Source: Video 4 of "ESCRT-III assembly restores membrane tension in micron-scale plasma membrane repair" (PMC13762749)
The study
The authors wound the epidermis (hyp7, a large multinucleated syncytium) of living young adult C. elegans with a laser, a glass needle or ultrasound, and follow the ESCRT-III protein VPS-32, the worm counterpart of CHMP4B, to learn how it responds to membrane wounds of different sizes.

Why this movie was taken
It belongs to the basic description of VPS-32 at needle wounds and covers a late period, with filming starting 6 h after puncture. The worm is otherwise unmutated and carries a single-copy VPS-32::GFP transgene driven by the vps-32 promoter; green shows where VPS-32 is. One panel, spinning-disk confocal, one frame every 10 s, 121 frames. The printed clock (HH:mm:ss) runs from 00:00:00 to 00:20:00; the caption calls it time after wounding, but as filming starts at 6 h it appears to count from the start of filming. Scale bar 10 µm. No label in the frames marks the wound edge.

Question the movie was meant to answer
How does VPS-32::GFP at a needle wound behave over about 20 min, starting 6 h after injury?

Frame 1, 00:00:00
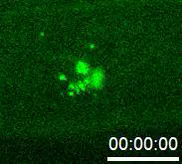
The epidermal syncytium hyp7 is a thin, multinucleated sheet beneath the cuticle, so a needle puncture opens one very large shared cytoplasm to the outside. In other cells, calcium entering through a wound promotes recruitment of ESCRT-III. Its main subunit, VPS-32/CHMP4B, is a soluble monomer that polymerises on membrane into filaments, which constrict necks facing away from the cytosol so that damaged membrane can be shed; the ATPase VPS-4 then disassembles them. The same machinery also sorts cargo on endosomes and can act on damaged lysosomes. In laser-injured human cells CHMP4B gathers within about 4 min and membrane is shed within 2–15 min (PMC6491720), so the test here is whether VPS-32 is still engaged 6 h after a needle wound, and whether its assemblies are stable or turning over.

At the start of filming, VPS-32::GFP is still strongly concentrated in a cluster about 6 µm across, presumably at the puncture site. Two bodies, one round and about 1.8 µm wide, the other about 2 by 2.4 µm, sit beside a string of smaller, partly merged puncta, while two faint puncta lie apart and the surrounding cytoplasm holds only a dim, diffuse pool. The large bodies far exceed a single ESCRT-III neck, so they are probably many polymers on piled-up membrane or clustered endosomes, although protein aggregates are possible. One frame cannot show whether they exchange subunits.

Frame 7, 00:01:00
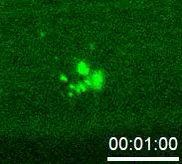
VPS-32 stays locked in its wound cluster over this first minute: both large bodies, the string of smaller puncta and the separate punctum beside it keep their places relative to each other, with no visible fusion, splitting or departure. Anchored material, such as piled-up membrane or tethered endosomes, would behave this way, whereas freely trafficking endosomes would be expected to move apart. A constant outline does not mean static filaments, because VPS-4 could be removing subunits as fast as the diffuse cytoplasmic pool replaces them; photobleaching recovery would be needed to tell.

The one hint of change is outside the cluster, where the nearer of the two isolated puncta wobbles slightly and dims, mostly in the second half of the minute. It may be a small endosomal assembly losing VPS-32, since single ESCRT-III assemblies elsewhere often last only minutes. The smaller puncta in the string also look slightly weaker, so a small focus shift could explain both.

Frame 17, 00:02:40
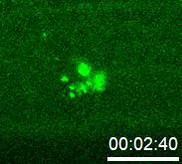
VPS-32 remains engaged at the wound, and its cluster shows no net assembly or dispersal over these 100 s. The two large bodies keep their size and spacing, and the separate punctum stays beside them while the whole group drifts slightly together. This strengthens the case for material held in place, though it still does not distinguish stable filaments from polymers whose subunits are continually exchanged.

Within the string, the outermost small punctum becomes somewhat brighter from about 00:01:50 and stays so, while its neighbours look more separate by 00:02:40. Individual sites may be gaining or losing VPS-32, or small membrane bodies may be shifting within a tether, but a change in focus could do the same.

The nearer isolated punctum fades, reappears faintly several times and is not detectable at 00:02:40. My earlier suggestion that it was losing VPS-32 is therefore weakened: a small, mobile endosome moving in and out of the focal plane fits at least as well.

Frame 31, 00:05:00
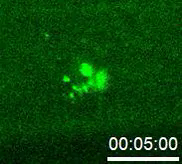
VPS-32 stays engaged at the wound, now through five minutes of filming, with no sign that the cell is clearing the cluster. Both large bodies and the separate punctum keep their size and brightness. If VPS-4 is removing subunits here, replacement from the dim cytoplasmic pool must roughly balance it; otherwise the polymers, or aggregates, are simply long-lived.

The remoter isolated punctum also persists, and shifts by about the same few tenths of a micrometre as the large bodies. That shared movement is probably the tissue moving as a whole, so this small assembly too seems held in place rather than transported.

The outermost punctum of the string keeps its earlier gain until about 00:04:40, then looks weaker and slightly displaced from its neighbours at 00:05:00, when the rest of the string also looks dimmer. It could be losing VPS-32, but a small tilt or focus change is as likely, and later frames must show whether the loss lasts.

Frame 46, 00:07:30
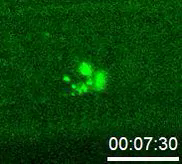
VPS-32 is still held at the wound after seven and a half minutes, and both large bodies and the separate punctum keep their size and spacing. The cell has neither cleared nor enlarged the main assemblies, so the balance between polymer loss and replacement, or simple persistence, still holds.

The smaller assemblies are less steady. The outermost punctum of the string is bright again by 00:05:20, so its dimming at 00:05:00 was not a lasting loss. It then weakens from about 00:07:00 and is small and faint at 00:07:30, when the signal joining the string to the neighbouring large body has also thinned and leaves a more distinct punctum between them. Local VPS-32 disassembly could do this, but the remote isolated punctum also fades at 00:07:30, so a focus shift may contribute.

Outside the cluster, the nearer isolated punctum returns: from about 00:05:30 a faint signal reappears at its old place relative to the large bodies, is clearest at 00:06:10, shows again at 00:07:00 and is gone at 00:07:30. An assembly that repeatedly returns to one place is more likely held near the wound while its focus or VPS-32 content varies than a new endosome passing through.

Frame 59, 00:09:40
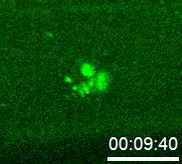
VPS-32 remains engaged at the wound to nearly ten minutes of filming, and the cell has still not cleared its main assemblies. Both large bodies and the separate punctum hold their arrangement, and the remote isolated punctum shares their slight drift of about 0.3 µm, again pointing to tissue movement rather than transport.

The earlier thinning between the string and the neighbouring large body was not lasting disassembly, because signal joins them again by 00:07:50 and still does at 00:09:40. The remote punctum also recovers by 00:07:50, making a focus shift the simpler explanation for both. The outermost punctum is different: it recovers partly at 00:08:00 and again around 00:09:00, but each recovery is weaker than before, and at 00:09:40 it is close to background while the rest of the string keeps its signal. This stepwise decline fits one small assembly losing VPS-32, or slipping out of the focal plane, beside neighbours that persist.

The large body beside the string looks more mottled at 00:09:40. This could reflect subunit loss, or several smaller assemblies packed together, but focus or bleaching could also do it, and one such frame is weak evidence.

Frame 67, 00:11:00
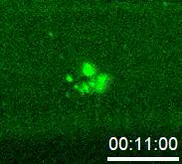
VPS-32 remains concentrated at the wound, but the cell now shows the first clear relative movement within the cluster. The large body beside the string keeps its place to within about 0.2 µm until 00:10:30. By 00:10:50 it has changed outline and its signal has shifted a few tenths of a micrometre toward the string, and it stays that way at 00:11:00. The other large body, the separate punctum and the remote punctum drift slightly the other way, so whole-tissue movement alone does not explain it. Membrane bodies may be repacking within a loose tether, or VPS-32 may be redistributing along one body; a local tilt exposing a different part of the body is also possible. Fusion is not shown.

That body is again bright and fairly compact at 00:11:00, so its mottling at 00:09:40 was not lasting subunit loss. The outermost punctum stays near background; the faint spot still visible at that end of the cluster is a second, dimmer punctum about 1 µm farther out that has been there since the start. So one small assembly has dropped out while a dimmer neighbour remains, which favours local VPS-32 loss or a small change in depth over a general loss of focus. Another very faint spot, between the cluster and the remote punctum, has also been present since the start and keeps its place beside the cluster, so it is more likely a small, held VPS-32 assembly than a passing endosome.

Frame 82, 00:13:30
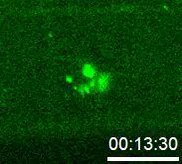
VPS-32 is still held at the wound after 13.5 minutes of filming, and the large body's recent movement within the cluster proves reversible. This body lies closest to the string at about 00:11:50–00:12:00, then its signal gradually moves back by a few tenths of a micrometre, leaving a clearer gap at 00:13:30. My repacking idea therefore needs softening: the membrane bodies are not progressively merging, and sway on a loose tether or tissue tilt fits better. The body's edge also looks more diffuse at 00:13:30, but its similar mottling at 00:09:40 recovered, so subunit loss cannot be inferred. The other large body and the separate punctum remain compact.

Far from the wound, a punctum near the tissue's edge brightens from 00:11:20, shifts by roughly 0.7 µm by 00:11:50, then returns and weakens by 00:13:30. Its excursion peaks at the same time as the large body's, so a local twitch or tilt of the body wall may have moved both, although the remote punctum and the compact body hardly respond. It is probably an endosome carrying VPS-32 for routine sorting, but its movement here need not be its own.

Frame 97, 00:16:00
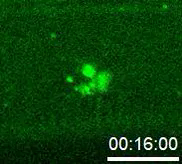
VPS-32 remains engaged at the wound after 16 minutes of filming, and both large bodies, the string and the separate punctum are still there, with no net clearance. The large body beside the string leans toward it again only briefly, by about 0.2 µm at 00:14:40, and is back ten seconds later, while the other large body and the separate punctum barely move. Such a small, single-frame lean agrees with flexible anchoring but adds little to the case, since local tilt would look the same.

I should correct my view that the remote isolated punctum is held in place: between 00:14:00 and 00:14:20 it jumps almost 1 µm, mostly toward the cluster's level, stays there at 00:14:40, then is largely back by 00:15:10 and drifts on slightly past its old position. The cluster and the bright edge punctum do not follow, so this punctum is probably a small endosome moving locally.

A second faint punctum near the tissue's edge, barely above background at 00:13:30, is distinct by 00:14:40 and persists to 00:16:00. This could be VPS-32 assembling on an endosome, or an endosome entering focus.

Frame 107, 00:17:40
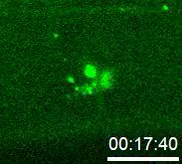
VPS-32 is still engaged at the wound after 17 min 40 s of filming, and the cell has not cleared its main assemblies. The large body beside the string swings away from it again, by roughly 0.5 µm overall, about twice the drift of the other large body. The string now resolves into separate puncta, including one in the widened gap. This again fits several membrane bodies on a flexible tether; their separation need not mean VPS-32 disassembly, since tilt could also open the gap.

A very faint streak, 1–2 µm long, lies beneath this body, as it has faintly from early in the movie. It falls in line with dim circumferential bands of VPS-32::GFP spaced about 1.5 µm apart along the neighbouring epidermis, close to the 1–1.5 µm width of cuticle annuli (PMC11304992). It is therefore probably cytoplasm or membrane following an annulus, brighter next to the wound, rather than a tubule drawn out of the body.

Near the tissue's edge, the first punctum brightens by 00:17:40. The second brightens from 00:16:20 to about 00:17:10, then weakens again; a persistent endosome moving through focus seems likelier than one brief assembly.

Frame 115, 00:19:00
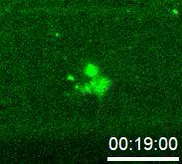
VPS-32 is still held at the wound after 19 minutes of filming, while the large body beside the string makes its largest excursion so far. It first leans back, closing the gap to the string by about 00:18:30 and touching the other large body in projection at 00:18:40, then partly withdraws by 00:18:50. Its clearest step comes between 00:18:50 and 00:19:00, leaving it about 1 µm from its 00:17:40 position, with its signal overlapping the nearest string puncta. The other large body and the separate punctum move only about 0.2 µm. Contact or overlap in projection is shown, but fusion is not, and earlier approaches reversed.

The body now ends in a short taper over the faint streak. A membrane fold or tether could do this, but the streak lies in line with the circumferential bands of the epidermis, so the body may simply overlie one of them.

The bright punctum near the tissue's edge also jumps about 1 µm in the same ten seconds, in a different direction, and the fainter punctum beside it shifts about half as far the same way. A twitch of the underlying body wall, deforming the epidermis unevenly, could move all of these, although the remote punctum hardly responds.

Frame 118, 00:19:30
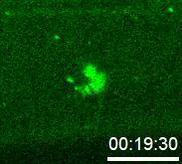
VPS-32 remains engaged at the wound, and the two large bodies again overlap in projection, more fully than in their brief contact at 00:18:40. The body beside the string moves about 0.4 µm by 00:19:10 and touches its large neighbour, partly withdraws and looks mottled at 00:19:20, then returns compact at 00:19:30 with no clear gap. This back-and-forth every ten seconds fits flexibly held membrane bodies, perhaps rocking in depth, better than steady merging or VPS-32 assembly. Membrane fusion would need a membrane marker to show.

The taper seen at 00:19:00 was not lasting: only the faint streak remains below the body, in its usual place, so a tether is unlikely.

Near the tissue's edge, the bright punctum moves back by about 0.8 µm between 00:19:10 and 00:19:20, and its fainter neighbour follows by about 0.3 µm, just as the large body also steps back the way it came. Opposite directions at the two places, reversing together, support an uneven twitch of the body wall more than independent endosome movement. A third, very faint punctum farther along that edge, detectable from about 00:18:40, is probably an endosome entering focus.

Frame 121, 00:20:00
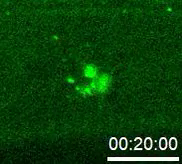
VPS-32 is still concentrated at the wound after 20 minutes, and no lasting fusion of the two large bodies is seen. The body that overlapped its neighbour moves away by almost 1 µm between 00:19:30 and 00:19:40, exposing a separate string punctum, then holds there and regains a bridge of signal to the string by 00:20:00. The other large body, the separate punctum and the bright edge punctum barely move in this step, so a shared twitch of the body wall cannot explain all of its motion; flexible local attachment or rocking in depth, which could also explain this body's softer outline, fits this step better.

The faint streak stays put while the body moves, as expected if it belongs to the circumferential banding of the epidermis rather than to the body.

Over the movie, the cell neither cleared nor clearly enlarged its main VPS-32 assemblies, so engagement outlasts the minutes reported for injured human cells (PMC6491720). Persistence is not unique: in macrophages, micrometre-sized ESCRT structures stay immobile at the plasma membrane for hours (PMC10200693). Whether these are ESCRT polymers turning over through VPS-4, long-lived filaments or aggregates on membrane remains open; photobleaching recovery and a membrane marker at this stage would help decide.

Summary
VPS-32 is a soluble ESCRT-III subunit that polymerises on membrane, and VPS-4 disassembles the polymers; in other cells, this machinery sheds damaged membrane. In the worm epidermis, ESCRT-III is also needed to bring the membrane-fusion proteins SYX-2 and EFF-1 to wounds (PMC7855202). Here, 6 h after puncture, VPS-32::GFP is already concentrated in a cluster about 6 µm across, presumably at the wound: two large bodies, a string of puncta and a separate punctum. The cell keeps these main assemblies through 00:20:00, without clear growth, clearance or lasting fusion; total cluster signal ends about 9% lower, which bleaching could explain because the cytoplasmic signal also falls. The compact large body and the separate punctum hold their arrangement as the group drifts by about 1 µm. The other large body moves reversibly from 00:10:50, touches its neighbour in projection at 00:18:40, then swings by up to about 1 µm, overlapping it at 00:19:10 and 00:19:30 and separating by 00:19:40. Smaller assemblies are less constant: the nearer isolated punctum fades in the first minute, returns faintly until about 00:07:00 and is not seen again, and the string's outermost punctum declines from about 00:07:00 to near background by 00:10:00 while its neighbours persist. Flexible attachment and uneven body-wall movement could both contribute to the motion; no membrane marker tests this.

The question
The movie answers this partly. It shows clearly that VPS-32::GFP stays concentrated in the presumed wound cluster for 20 min, from about 6 h to 6 h 20 min after injury: the same main assemblies are recognisable at 00:00:00, 00:05:00, 00:11:00, 00:17:40 and 00:20:00. Within that persistent cluster, one small punctum is lost from view and one large body moves back and forth (00:10:50–00:13:30 and 00:18:20–00:19:40). The movie does not show whether subunits exchange, whether the signal is functional polymer or aggregate, or whether recruitment was continuous from wounding. In a companion photobleaching movie of a large wound at 1 h, the bleached signal regained about half of its loss within roughly 2 min and then stopped recovering, which suggests mixed mobile and stable VPS-32 there; that cannot be carried over to 6 h. This movie follows one worm without a wound-edge or membrane marker, so persistence cannot be equated with continuing repair.

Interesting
1. The main assemblies form an open arc around a dim centre about 2 µm wide (00:05:00, 00:11:00, 00:20:00). In a companion needle movie, VPS-32 puncta surround a centre lacking membrane marker until at least 95 min, so the arc may be a late remnant of such a ring around a closing puncture or scar. The arrangement is clear but its meaning is a guess; image VPS-32 with membrane and actin markers in z-stacks from wounding to 6 h.

2. One large body is mottled and mobile, whereas its neighbour stays compact and moves little. They could be different structures, such as loosely tethered vesicles versus a dense membrane pile or aggregate. I am fairly sure of the differing motion in projection, less sure of its cause: several of its steps coincide with jumps of puncta at the tissue's edge, so body-wall twitches or tilt probably contribute. Correlative electron microscopy and photobleaching recovery of each body at 6 h, with and without VPS-4, in a paralysed worm would test this.

3. Puncta become visible along the tissue's distant edge in the second half, with three at 00:20:00. A companion movie of unwounded epidermis shows many scattered VPS-32 puncta, so these need no wound explanation and are probably endosomes entering focus. Compare z-stacks of wounded and unwounded worms carrying an endosome marker.

